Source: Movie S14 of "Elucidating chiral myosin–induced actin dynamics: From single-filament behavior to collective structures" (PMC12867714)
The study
The authors fix purified motor domains of Chara corallina myosin XI to a coverslip, let actin filaments bind to them, add ATP, and film how single filaments and dense populations of filaments move. There are no cells.

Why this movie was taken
It tests an added actin-bundling protein, 1.6 µM Arabidopsis villin 1, supplied with the ATP solution. Actin was loaded at 2.4 µM without ATP and unbound filaments were washed away before ATP was added. The same preparation without villin was filmed separately. Fluorescence microscopy, single panel, greyscale: most actin is unlabelled, mixed with a small fraction of fluorescently labelled filaments, so bright signal is labelled actin; myosin and villin are not visible. The field is larger than in the other movies. The film opens with a title card, then covers 40–290 s after ATP addition at 20× speed. The clock printed at top right is not time after ATP. Scale bar 25 µm.

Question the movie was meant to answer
When villin is present, how do the actin filaments move and become arranged after ATP is added, and on what timescale?

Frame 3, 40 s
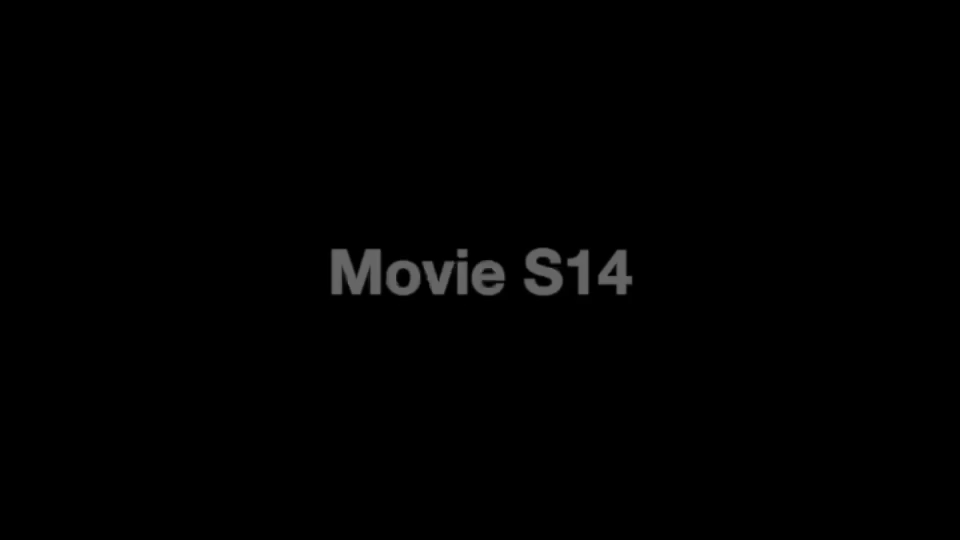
The system is a reconstituted actin–myosin surface with no cell around it. Motor domains of Chara myosin XI, the fastest myosin class known, are fixed to the glass. Without ATP they hold actin in rigor, so the loaded filaments should have started out pinned where they landed. ATP lets each head release, rebind and stroke. Because the heads walk toward the barbed end but cannot move themselves, each filament should glide with its pointed end leading.

At high density, gliding filaments collide, and collisions can turn them to run alongside one another. Villin 1 adds a lasting bond: in other work it bundles actin and, unlike many villins, is insensitive to calcium and does not sever. The experiment therefore asks whether crosslinking turns brief alignments into stable bundles, and whether those bundles keep moving or are held back by filaments of opposite polarity pulling against each other. In Chara cells, bundles of uniform polarity are the tracks for cytoplasmic streaming.

This frame is only the title card, so it shows no actin and says nothing about the state of the filaments. Filming starts about 40 s after ATP and villin arrived, so gliding and some bundling have probably already begun, and the initial bound state may not be seen.

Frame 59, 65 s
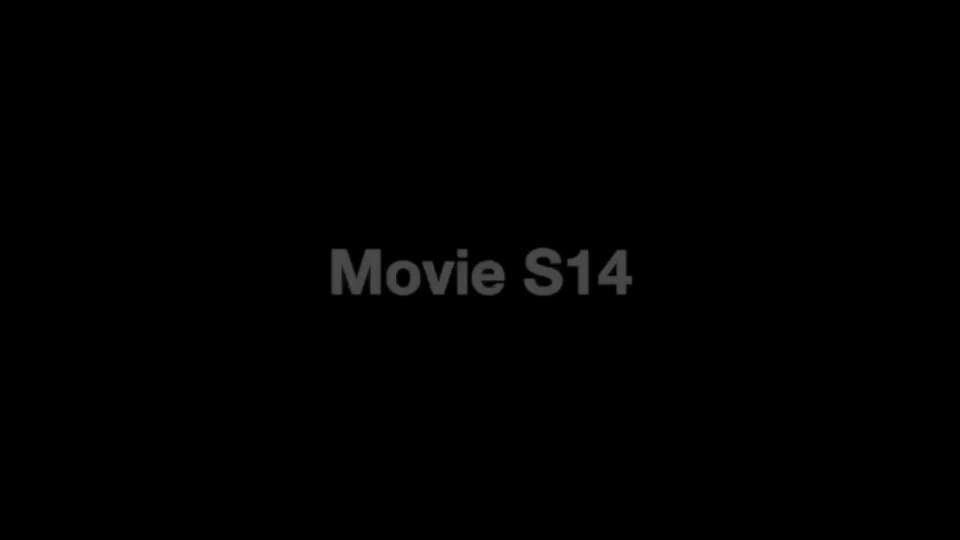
The actin is still out of view: the title card only brightens and fades over this interval, so nothing here shows whether filaments are gliding, bundling or stalled, or how villin has affected them. The lack of signal is not evidence that labelled actin is absent from the myosin surface.

It does affect the timescale. The card takes up film time, so the labels up to 65 s probably do not mark real time after ATP, and the first actin image may be closer to 40 s than its label suggests. Even 40 s is long for this motor. In other work full-length Chara corallina myosin XI moves actin at about 20 µm per second, but the isolated motor domain used here lacks most of the lever arm and gives only about 3–5 µm per second (PMC8872768). A freely gliding filament could still have travelled more than 100 µm and met many neighbours, so the first actin image should be read as a system already under way, not as the starting arrangement.

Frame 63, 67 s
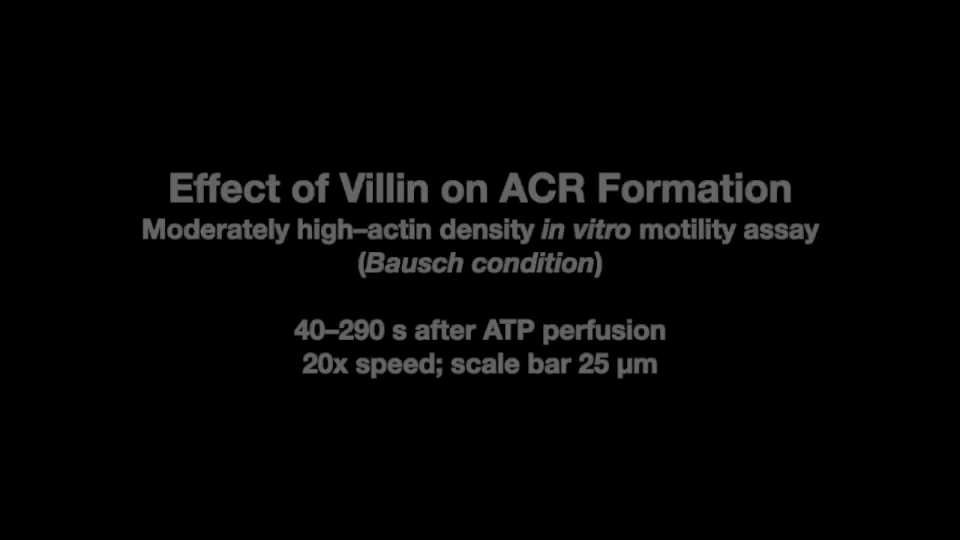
No actin is visible yet, so nothing can be said about gliding or bundling. The second title card does sharpen the question: it names "ACR formation" at moderately high actin density. ACR stands for actin chiral rings in this study, closed loops of filaments that circulate with one preferred handedness. A ring could arise if the motors bias each filament to curve to one side as it glides and neighbours align along that curve.

Villin could then act either way: its crosslinks could stiffen bundles and oppose bending, or lock a bent bundle into a lasting loop. "Bausch condition" is the study's name for a loading protocol, in which filaments bind the motors first and unbound actin is washed away before ATP, so everything that moves should start from filaments already on the surface. The features to follow are whether bundles close into rings, which way any rings turn, and whether they persist.

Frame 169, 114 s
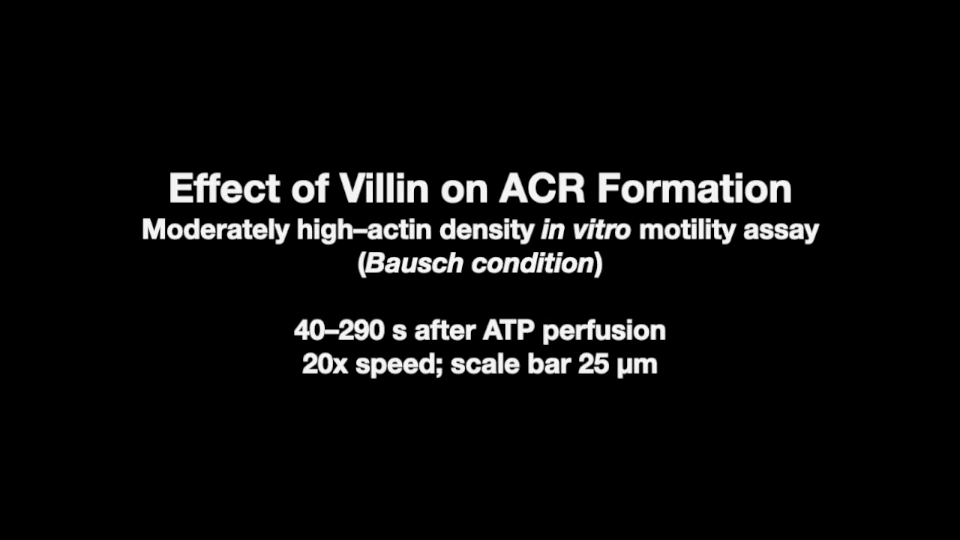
The actin still cannot be seen: the second title card holds through the whole interval, so these frames show nothing about gliding, bundling or ring formation. The labels have now run 74 s past the stated start without an actin image, so they cannot be read as time after ATP. The first actin image should still represent about 40 s.

The card's 20× speed sets what can be learned once actin appears. At the 3–5 µm per second expected of the isolated motor domain (PMC8872768), a filament should move only about 2–3 µm between film frames roughly 0.7 s apart. Where labelled filaments are sparse, they should therefore be traceable one by one, along with slower changes in where bundles lie, how they bend and whether loops close. A structure that keeps its place need not be stalled by villin crosslinks: filaments could be circulating within it, and moving bright patches would be the test.

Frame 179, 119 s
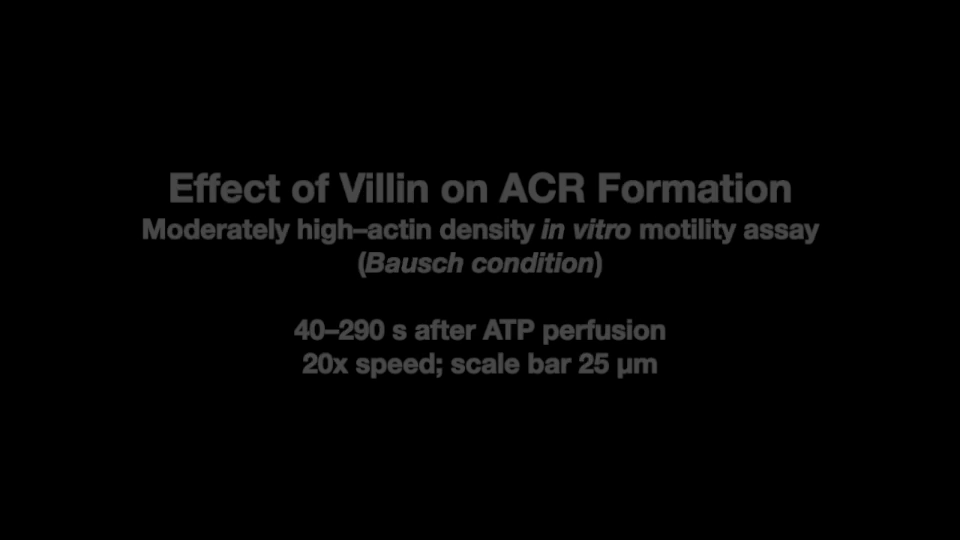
The actin on the myosin surface is still unseen: the title card only dims over this interval, so there is no evidence yet of gliding, bundling or rings.

One caution about cause can be set out first. In other work, actin driven by muscle myosin fragments without any crosslinker moved in disordered fashion when sparse, but above a critical density formed moving clusters, swirls and waves. In this study's own villin-free films, rings form too: at the same actin loading they appear about 10 min after ATP, and turn clockwise. Collective order can therefore arise from crowding and curved gliding alone, and loops here would not by themselves prove that villin made them. Villin's contribution would more likely show in how early the structures appear, how narrow and compact they are, and how fast the filaments within them move.

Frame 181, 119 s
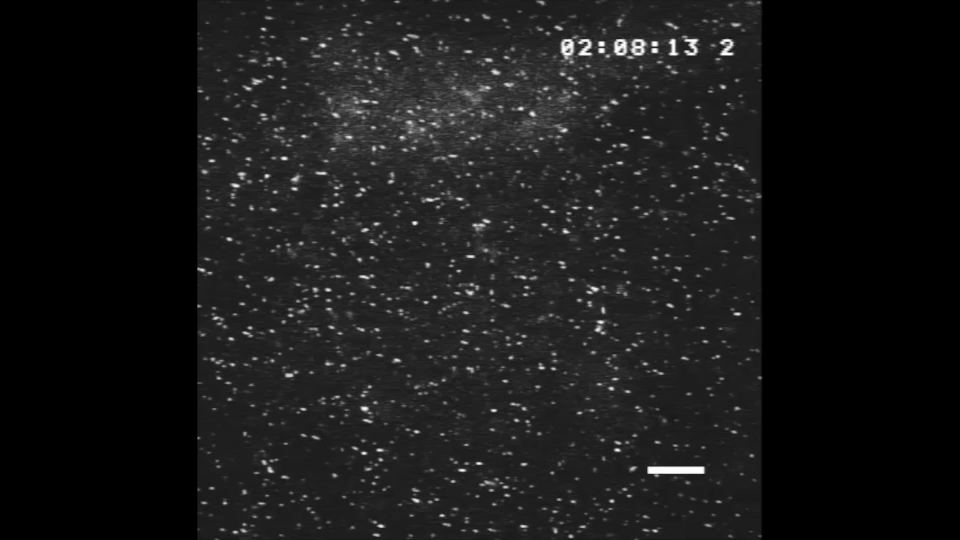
The labelled actin is now visible for the first time, and about 40 s after ATP and villin arrived it is dispersed but already ordered. Hundreds of short filaments, mostly spots a few micrometres long or less, are scattered over a field about 250 µm wide, and most of the elongated ones lie along one shared axis. There are no obvious bundles, streams or rings. An earlier note expected some bundling by now; large-scale bundling at least is not evident.

The shared axis is what nematic alignment looks like: colliding filaments have probably turned parallel, or the fluid flow during loading and washing laid them down that way. If they are gliding, tens of seconds of collisions in villin have not gathered them into large structures. Because most actin is unlabelled, small bundles could still hide among the spots, a few of which sit in tight groups. The hazier patch could be denser or unfocused actin, or uneven illumination.

One image cannot separate gliding from stalling, or show which way along the axis any filament points. The printed clock, 02:08:13, serves as the 40 s reference.

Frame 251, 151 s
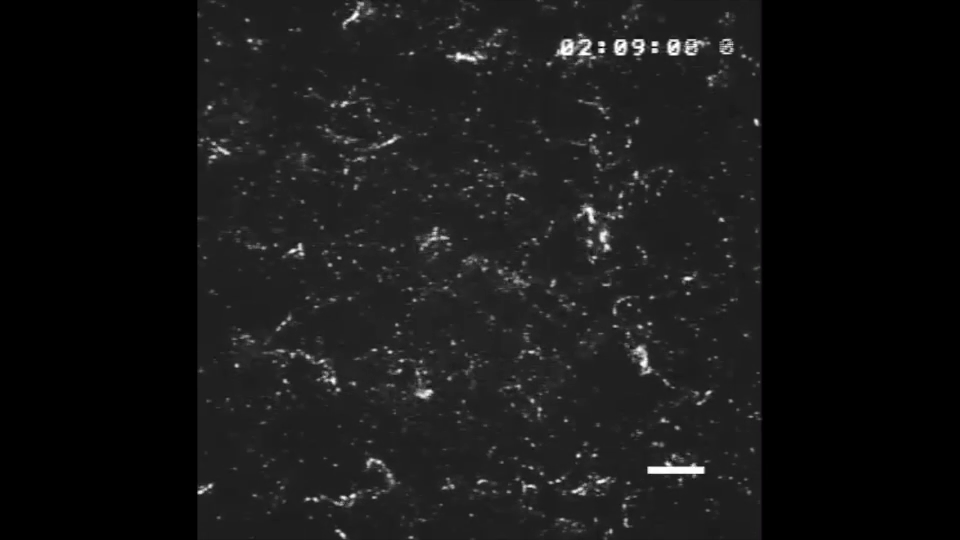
The actin is gliding as one coherent stream, and over about 47 s, to roughly 87 s after ATP, that stream bends clockwise while filaments gather into bundles and clumps. At first well over nine in ten moving filaments go the same way along the shared axis at about 2.5 µm per second, with a few passing in the opposite direction and a few stuck. The mean heading then swings clockwise by about 150°, the shared direction weakens around 75–80 s, and speed falls to about 1.7 µm per second. Myosin XI probably biases each filament to curve to one side, so a parallel population turns together and loses its order as the curves diverge.

Filaments stay largely dispersed for the first 15 s, small knots become distinct by about 60 s, and curved strings and brighter clumps then build up while the spaces between them empty. Two knots stay within a few micrometres of one place for about 30 s as they grow. Gliding filaments probably run into the knots, where villin crosslinks retain them; crowding alone could also start this. Some strings bend into hooks or arcs, but none has clearly closed into a ring.

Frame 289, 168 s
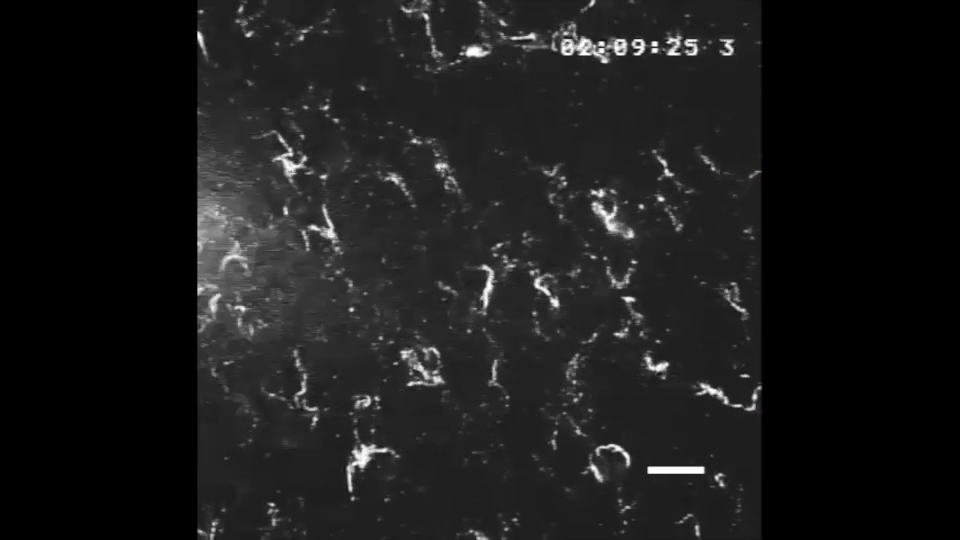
The actin is moving from loose clusters into continuous bundles that glide along their own length, reaching about 112 s after ATP by the printed clock. Dispersed spots thin out as strings become continuous, probably because gliding filaments join bundles and villin crosslinks hold them there.

One bundle near the centre thickens, kinks and shifts roughly 25 µm in under 20 s, its leading end turning clockwise while the rest follows the same bent path. Its net 1–2 µm per second matches the roughly 1.5 µm per second of the filaments still gliding singly, so it is not stalled; that is what bundles of mostly one polarity should do. The average heading of the moving filaments also keeps swinging clockwise, which explains why many bundles now lie across the original axis.

Rings can form but do not necessarily last: a hooked string closes into a loop about 20 µm wide by roughly 95–100 s after ATP, then collapses within about 10–15 s into a branched clump with tails. Another bundle now curves into an incomplete ring. The glow at one edge is probably unfocused light, not new bundles.

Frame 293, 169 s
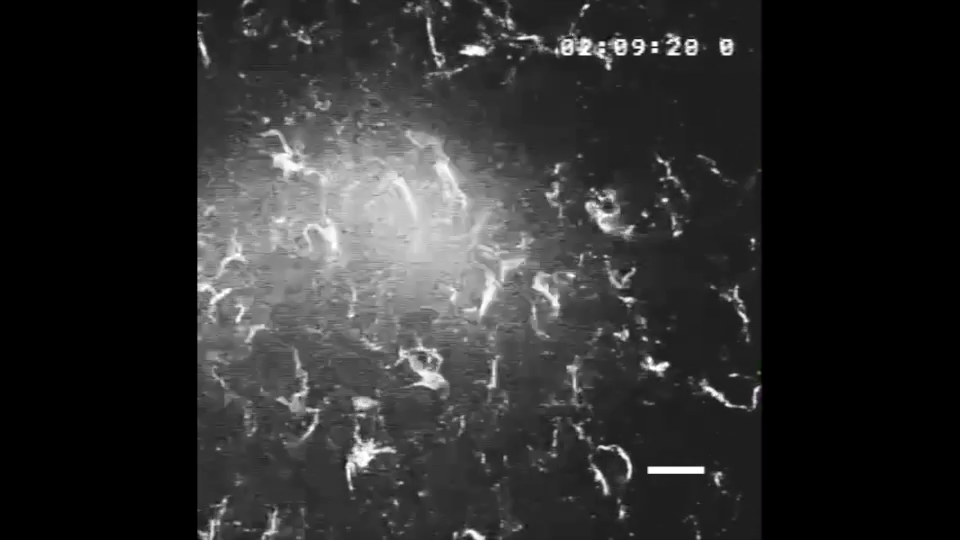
The bundles keep their places over about 2.7 s by the printed clock, to roughly 115 s after ATP, but the interval is too short to show that anything holds them. The faster bright features on the surface still move at about 1.5 µm per second, so a bundle sliding along its own length would advance only about 4 µm. The incomplete ring changes its arc and lengthens its free arm without closing, and, away from the glow, a loose beaded string condenses into a shorter, straighter bundle. These shifts of a few micrometres are about what ordinary gliding in this preparation would give; many other features barely move, and villin crosslinks or opposed polarities may restrain those.

The glow crosses roughly 70 µm from the field's edge at nearly 30 µm per second, many times faster than any filament glides, and does not carry the bundles with it. It is probably a fluorescent aggregate drifting in solution above the glass, perhaps detached actin, and not a wave of filaments on the myosin. Bundles beneath it look smoother and thicker, but blur and compression make that unreliable as evidence of growth.

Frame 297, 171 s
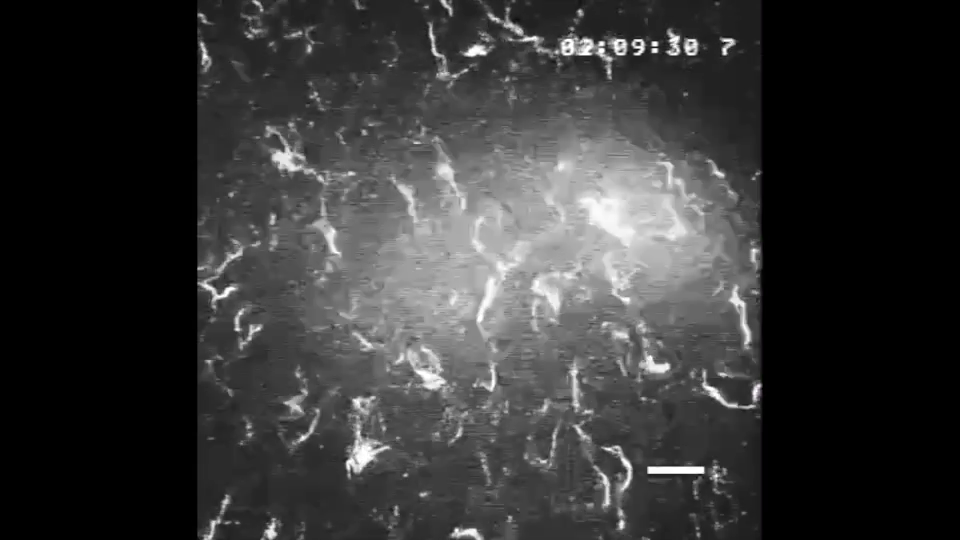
The bundles change shape mainly at their loose arms over another 2.7 s by the printed clock, to about 118 s after ATP. The incomplete ring loses ground: its arc straightens downward and a neighbouring strand lengthens beside it, leaving two nearly parallel arms instead of a closing loop. A hooked bundle nearer the opposite edge also loses most of its hook. Probably myosin keeps driving filaments along these arms at 1–2 µm per second, so an arc can unroll as easily as it can close while its end is free. Thicker parts look still, but a few seconds of gliding at this speed would move them only a few micrometres, so anchoring by villin or by opposed polarities is a guess.

The glow sweeps on another 85 µm or so, roughly 30 µm per second, without dragging the bundles along. The bundles it leaves behind look thin and sharp again, so their earlier thickening was mainly optical; whether the small looped clump now under the glow has really filled cannot be judged through it. This supports an unfocused aggregate carried in solution.

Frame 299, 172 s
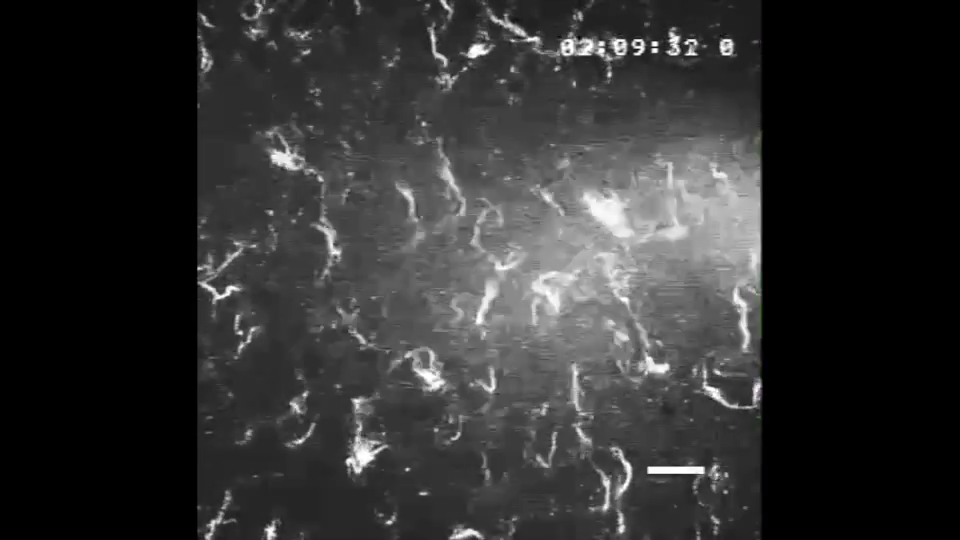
The bundles keep their positions on the myosin surface while strands at their margins connect and separate, over about 1.3 s by the printed clock, to roughly 119 s after ATP. Beneath the departing glow, a beaded strand now links a tangled clump to the bright bundle about 30 µm away, where a gap remained moments earlier. In the central bundle the opposite happens: a gap opens between its curved upper part and its straight lower arm, while a smaller bundle gains a tail several micrometres long.

Filaments gliding at 1–2 µm per second move only about 2 µm in this time, so no filament can have crossed the 30 µm link; its beads were probably already in place and were revealed as the glow thinned. The gap is small enough to be real, and could open because the two parts glide along different paths or because tension breaks a weak join. Video compression may exaggerate how suddenly these links appear.

The bright clump stays behind, still filled, as the glow moves away, so it belongs to the surface. The curved upper part of the central bundle now ends in a hook, but no stable ring is evident.

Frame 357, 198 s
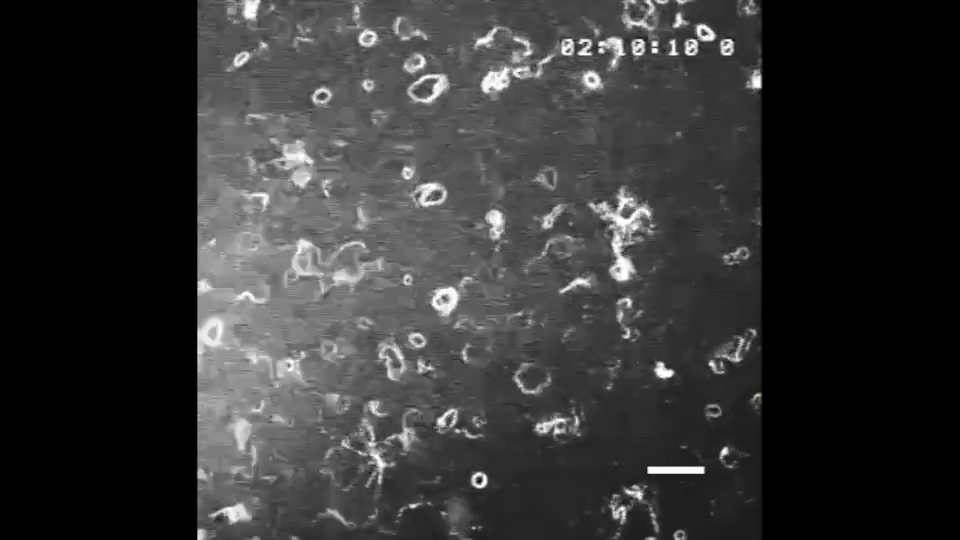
The actin bundles are now curling up and closing into rings that turn clockwise, the main reorganisation so far, reaching about 157 s after ATP by the printed clock. Long strings give way to roughly twenty loops about 5–17 µm across, most about 5–6 µm and most forming after about 130 s. The central bundle's tip runs up, over and back down, always clockwise, then meets its own side and draws in its tail within about 7–13 s.

Bright patches travel round nearly every ring clear enough to follow, all clockwise, at about 25° per second or 1.4 µm per second at the rim. The rings are therefore running treadmills of gliding filaments, not stalled coils. The shared handedness fits motors that curve each filament to one side, as in this study's villin-free films of single filaments; bundles of mostly one polarity would then steer as one, and villin probably joins the tip to the tail it meets.

One small ring stays put for about 30 s while shrinking. Outcomes still vary: another ring fills into a compact clump, and a loop beside the bright clump opens and becomes a knot. Branched clumps persist, perhaps because mixed polarity hinders curling.

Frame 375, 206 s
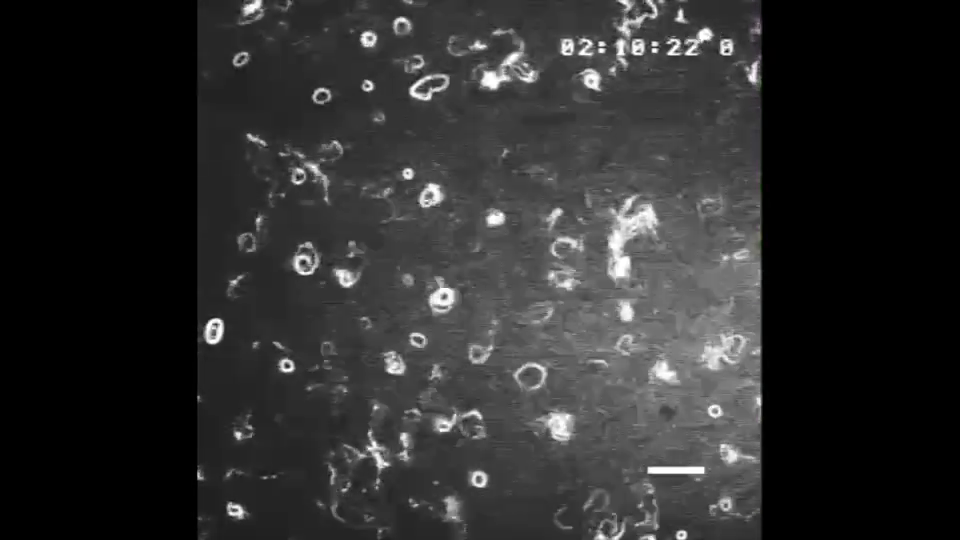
The ring population is maturing over 12 s, to about 169 s after ATP: new rings close, existing ones tighten or smooth, and some fail. A ring trailing a wavy bundle winds into a compact coil with a smaller loop inside, while its neighbour separates and curls by itself. Probably myosin keeps driving the tails along the curved path and villin holds each turn against the last. An irregular knot also resolves into a small, clean ring.

Filaments keep circulating inside the rings: every one clear enough to follow turns clockwise, with its rim moving at about 1 µm per second. That flow offers a reason why a jagged ring about 14 µm across becomes rounder without shrinking, since filaments sliding round it can even out the curvature without contraction. Another ring shrinks from about 14 to 10 µm.

Closure is not always permanent: one elongated ring crumples into a clump and another opens into hooked arms. Several small rings barely change in size or place, making them the most stable form so far, although their actin is moving. The branched star persists, consistent with opposed polarities.

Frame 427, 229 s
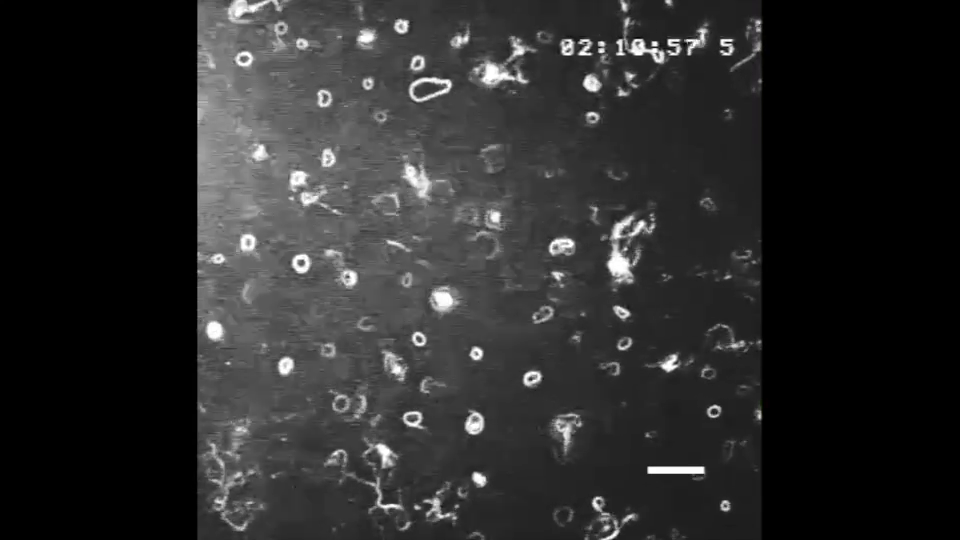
By about 204 s after ATP on the printed clock, clockwise-turning rings dominate the surface. Bundles still wind into new ones, and existing rings follow different fates. An arc beside the large bright clump takes up its tail and closes within about 18 s. Another bundle with a tail roughly 20 µm long is drawn into a coil in about 17 s, around 1 µm per second, close to the 1.4 µm per second at which bright patches run round the rings. The ring's own circulation therefore probably reels the tail in, with villin holding successive turns together.

The jagged ring that had rounded without shrinking now contracts from about 14 to 8 µm. It thickens and briefly shows a spiral with an inner end, suggesting overlapping ends slide past each other and increase the number of turns. Several other rings fill into compact spots, whereas many small ones about 5 µm across persist, completing a turn in about 12 s, and a large lobed loop smooths and widens, so contraction is not universal.

Branched clumps extend arms without so far curling into rings, as expected if opposed polarities pull outward.

